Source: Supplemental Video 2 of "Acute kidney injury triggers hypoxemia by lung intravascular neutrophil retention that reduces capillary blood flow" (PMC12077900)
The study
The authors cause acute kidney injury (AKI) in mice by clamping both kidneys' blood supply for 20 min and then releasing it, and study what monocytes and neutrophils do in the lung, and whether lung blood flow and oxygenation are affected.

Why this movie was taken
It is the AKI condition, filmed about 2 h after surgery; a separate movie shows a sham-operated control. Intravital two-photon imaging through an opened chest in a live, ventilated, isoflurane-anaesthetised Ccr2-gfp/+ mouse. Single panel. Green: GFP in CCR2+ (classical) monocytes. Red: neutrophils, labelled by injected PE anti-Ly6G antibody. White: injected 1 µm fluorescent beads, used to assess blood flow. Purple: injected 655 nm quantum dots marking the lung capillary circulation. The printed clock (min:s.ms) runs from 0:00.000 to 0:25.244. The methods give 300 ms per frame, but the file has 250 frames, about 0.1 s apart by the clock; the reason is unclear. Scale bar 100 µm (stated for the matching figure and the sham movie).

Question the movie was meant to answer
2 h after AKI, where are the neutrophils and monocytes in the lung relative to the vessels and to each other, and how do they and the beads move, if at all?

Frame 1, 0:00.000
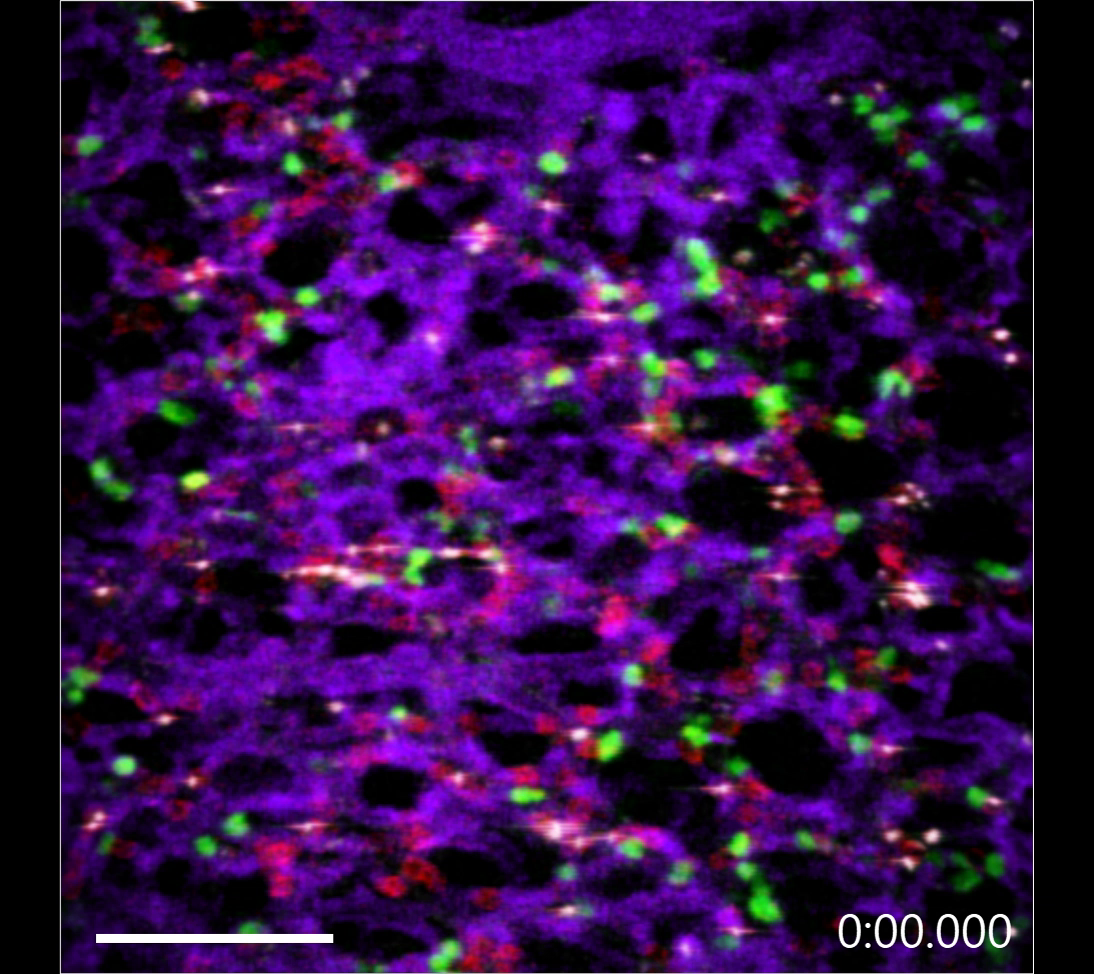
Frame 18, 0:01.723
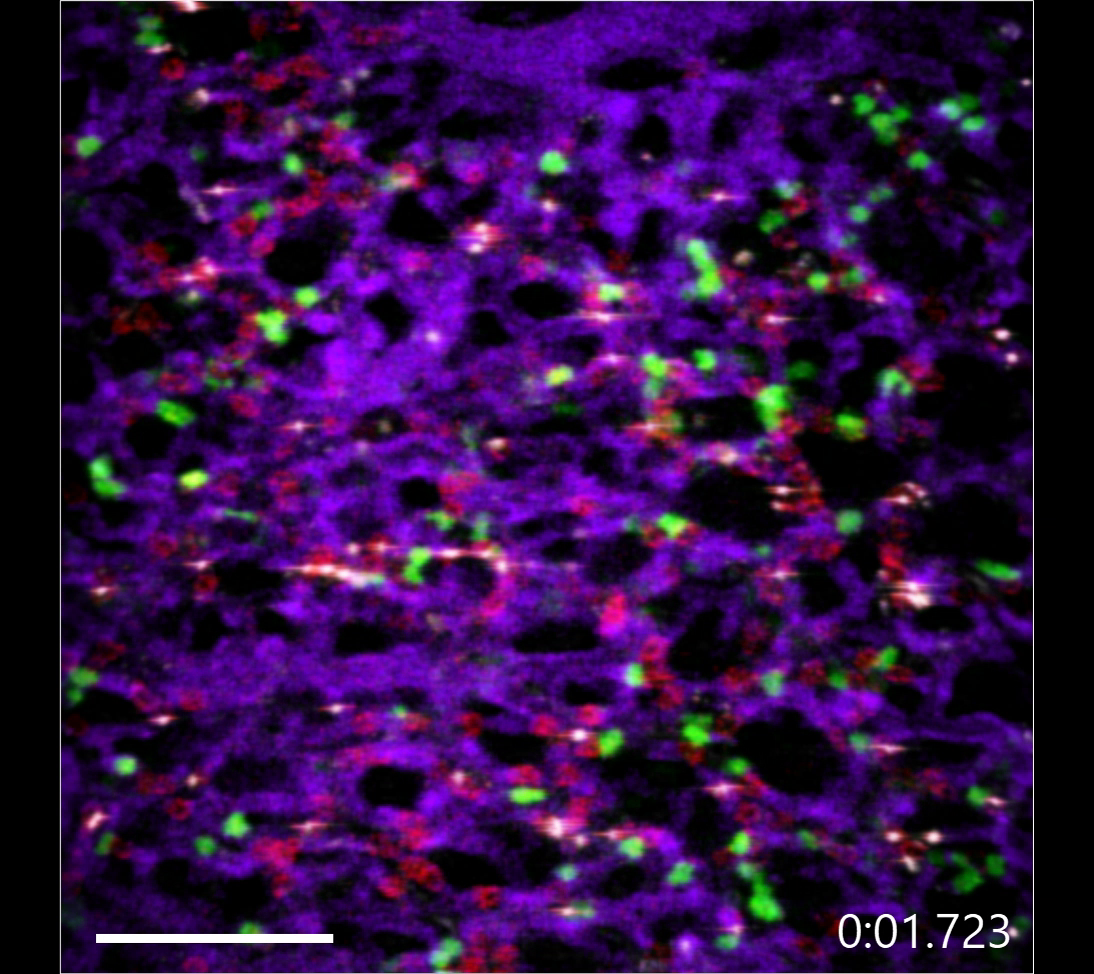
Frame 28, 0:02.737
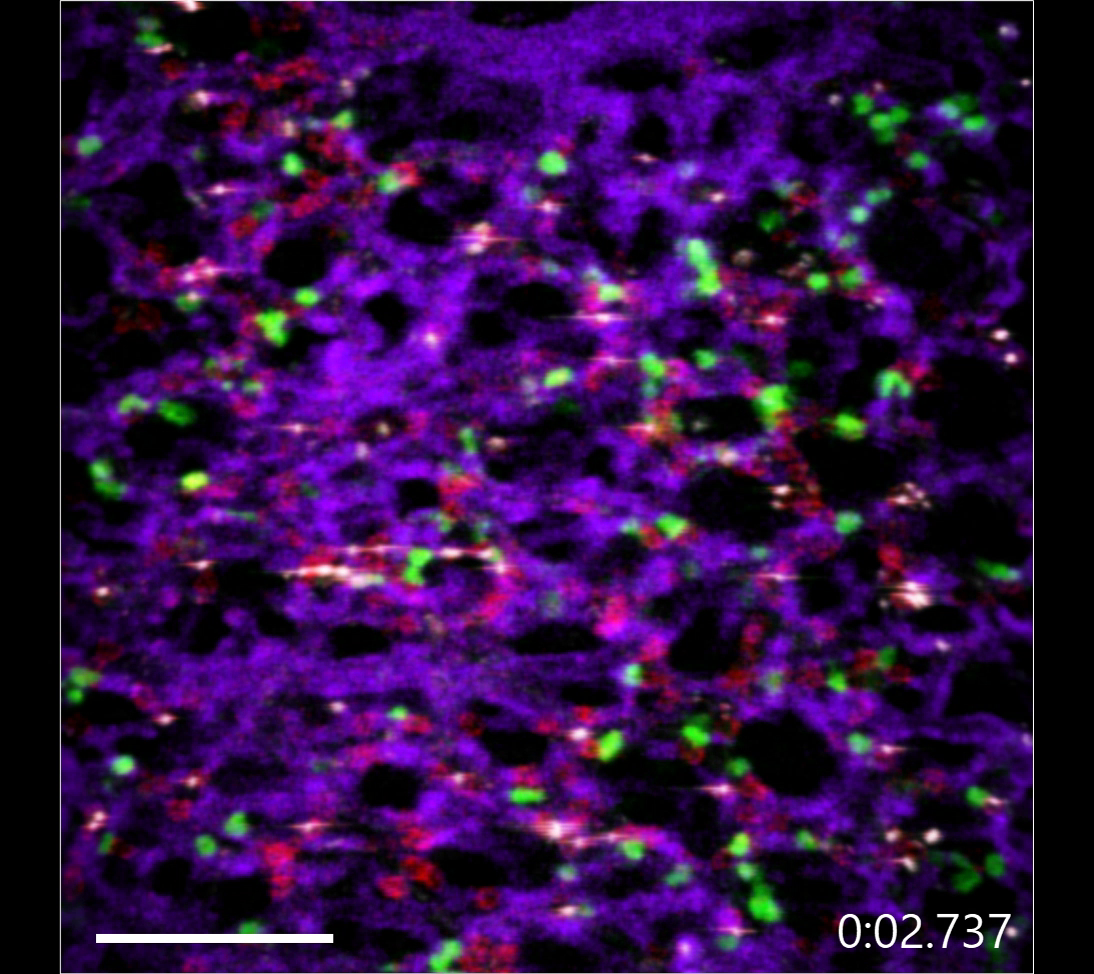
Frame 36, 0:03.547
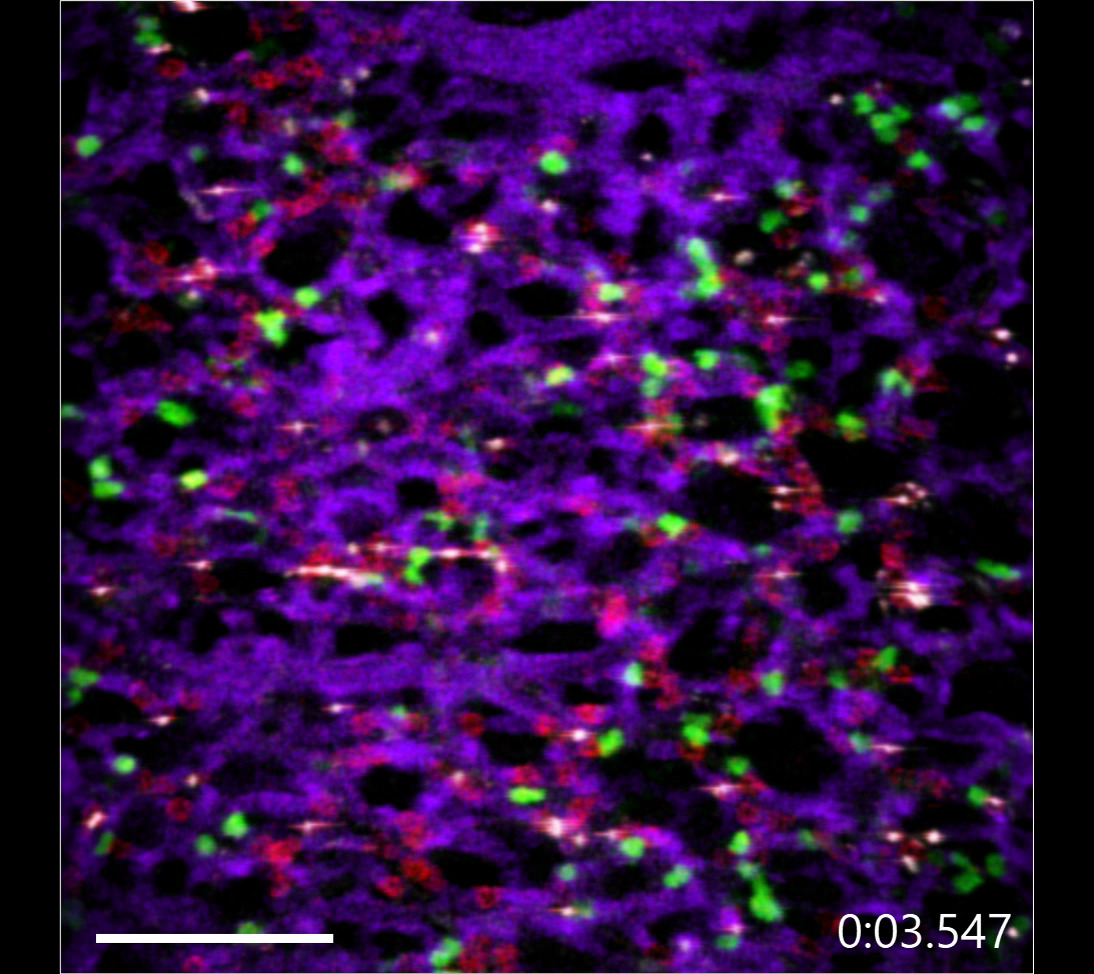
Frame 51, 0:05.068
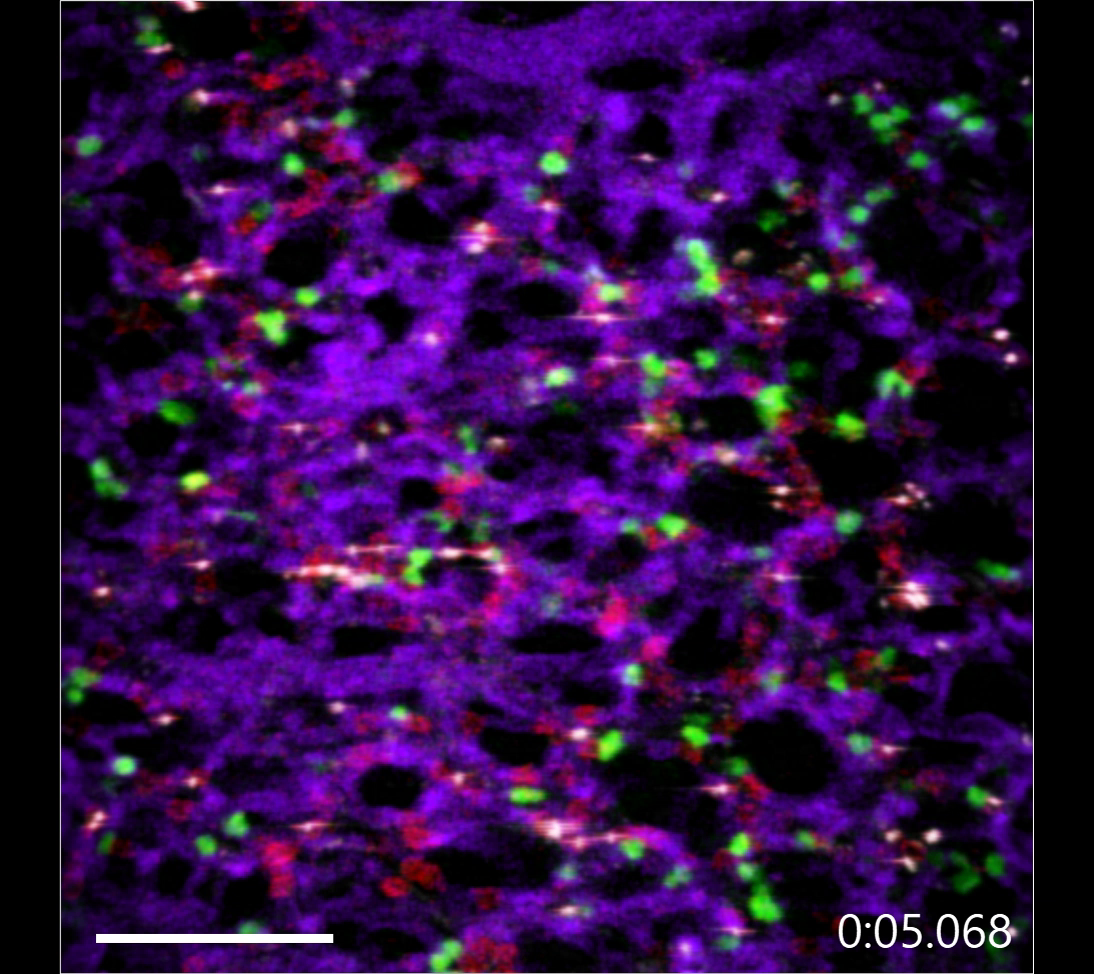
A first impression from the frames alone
At least two cells, probably three, use one short route that ends at the same stationary monocyte. Seen: a monocyte leaves a site just above this stationary monocyte and merges with it in the first second. Around frames 140-152 a second monocyte works free of a bright pair and pauses almost exactly where the first began, then is lost. Around frames 188-230 a neutrophil enters the same gap and deforms until it lies against the same stationary monocyte. The notes treat these as separate events. Inference: this is a recurrent bottleneck where monocytes and neutrophils are funnelled onto one retained cell. That would let a mixed cluster form by geometry alone, without specific adhesion.

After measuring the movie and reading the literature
Three cells pause beside one parked lung cell
In one mouse lung two hours after kidney injury, one monocyte and two neutrophils in turn paused for about half a second to one second beside the same parked monocyte and then disappeared from that spot, so it looks like a shared narrow passage and no cluster was seen to build there.

What the movie cannot settle comes first. There is one optical plane, no blockade, and no field-wide comparison of stops beside monocytes with stops elsewhere was made. Cause is therefore untested. No cell was traced beyond the exit next to the site, so onward travel is inferred.

The site is a small apparent capillary junction in the upper right-centre, beside a parked monocyte that hardly moves. At the start a monocyte sits about 15 µm above a gap beside this cell. In frame 4 it streaks down, rests there for about nine frames, slides to the lower left and is gone by frame 14. It did not merge. At frames 140-152 a second monocyte detaches near a bright pair, follows the upper branch, rests within 4-6 µm of where the first began, then fades; it was never seen in the gap.

The later neutrophil event is two neutrophils. One enters from the left, waits 33 frames, hops into the gap at frame 227, stays about nine frames and goes. The other runs down the upper branch in frames 196-198, rests in the gap for four frames and goes. So 3 of 4 moving cells paused in the gap and 0 of 3 remained visible. Each gave signal at the same lower-left exit, one in a single frame.

This favours a shared, narrow passage. It counts against geometry building a mixed cluster here: no visitor was seen to stay in 25 s, and the parked cell with its neighbouring neutrophils was present from frame 1. Stickiness is open. Three of the four cells also paused away from the parked monocyte, which argues against it; the fast neutrophil paused only beside it, which argues for it.

Shared paths are common. In this movie 9 pairs of time-separated tracks overlapped against 1.35 from shuffled placement, and 6 against 0.79 without this site. Sham gave 8 against 0.66, all neutrophil-channel tracks. Path sharing is therefore not special to AKI. The shuffle ignores vessel direction and the automatic tracks were not each checked, so it shows confinement to routes and nothing finer.

The source paper reports monocyte-headed neutrophil trains, slower neutrophils and a CXCL2 model; passages past a monocyte were not found in Figure 2 or the text and supplement read. Nearest work already describes slow, deforming transit through many lung capillary segments (PMC12126238). What is left as new is small: three visits to one arrested monocyte, none seen to end in capture, at one site in one animal. Times follow the printed clock and triple if frames are really 300 ms.

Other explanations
A. Brief adhesion or attraction to the parked monocyte. For: 3 of 3 cells that reached it paused, and N-fast paused nowhere else. Against: 3 of 4 cells also paused away from it (M1 >=3 frames, M2 7, N-slow 33), and N-slow dwelt longer there than at the monocyte. Probability 0.18; not testable here.
B. Different depths overlapping in projection, or cells leaving focus rather than moving on. For: single plane; M2 fades in place; 0 of 3 seen beyond the exit. Against: M1 and N-fast make the same turn, stop within a few pixels of each other and share an exit point. Probability 0.14.
C. A bottleneck that builds a lasting mixed cluster. Against: 0 of 3 visitors visibly retained; the parked cell and its neighbouring neutrophils were present at frame 1, so their assembly was not filmed. Probability 0.03.
Drift or image artefact: not supported for the main events (no drift, multi-frame tracks, neighbours unchanged).

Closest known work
Nearest: PMC12126238 (opened): lung neutrophils show prolonged, tortuous transit with deformation; cites 40-100 capillary segments per transit, with deformation in at least half. Same squeezing transit. Left as new: only that three cells in succession paused at one site beside an arrested monocyte and did not stay.
PMC12077900 (source, opened): monocyte-capped trains and slower neutrophils; differs in stressing retention.
PMC8089477 (opened): cites capillary transit times of 2 s to 20 min and tethering, crawling and adherent neutrophils at rest; clusters after E. coli challenge. No monocyte contact in the passages read.
PMC13419584 (opened): nucleated neutrophils often pause or turn in lung capillaries, ~0.10 µm/s; much slower.
From memory, not tested: classic lung videomicroscopy of neutrophils hopping and stopping at capillary sites.

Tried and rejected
First looked at the central white-red row and the greens above it: wrong site; a change map found the right one. Merging rejected by frames 10-16. A one-neutrophil account of 188-230 rejected by frames 193-203. M2 reaching the parked monocyte: no signal. AKI-specific routing rejected by sham. Exit points further on gave nothing for any cell. Centroids for M2 after frame 152 and N-slow at 199-202 are contaminated by neighbours and not used. The first overlap test lacked time separation and was replaced by; a check returned nothing. Searches found no paper on repeated pausing beside one arrested monocyte, but the tool is narrow.

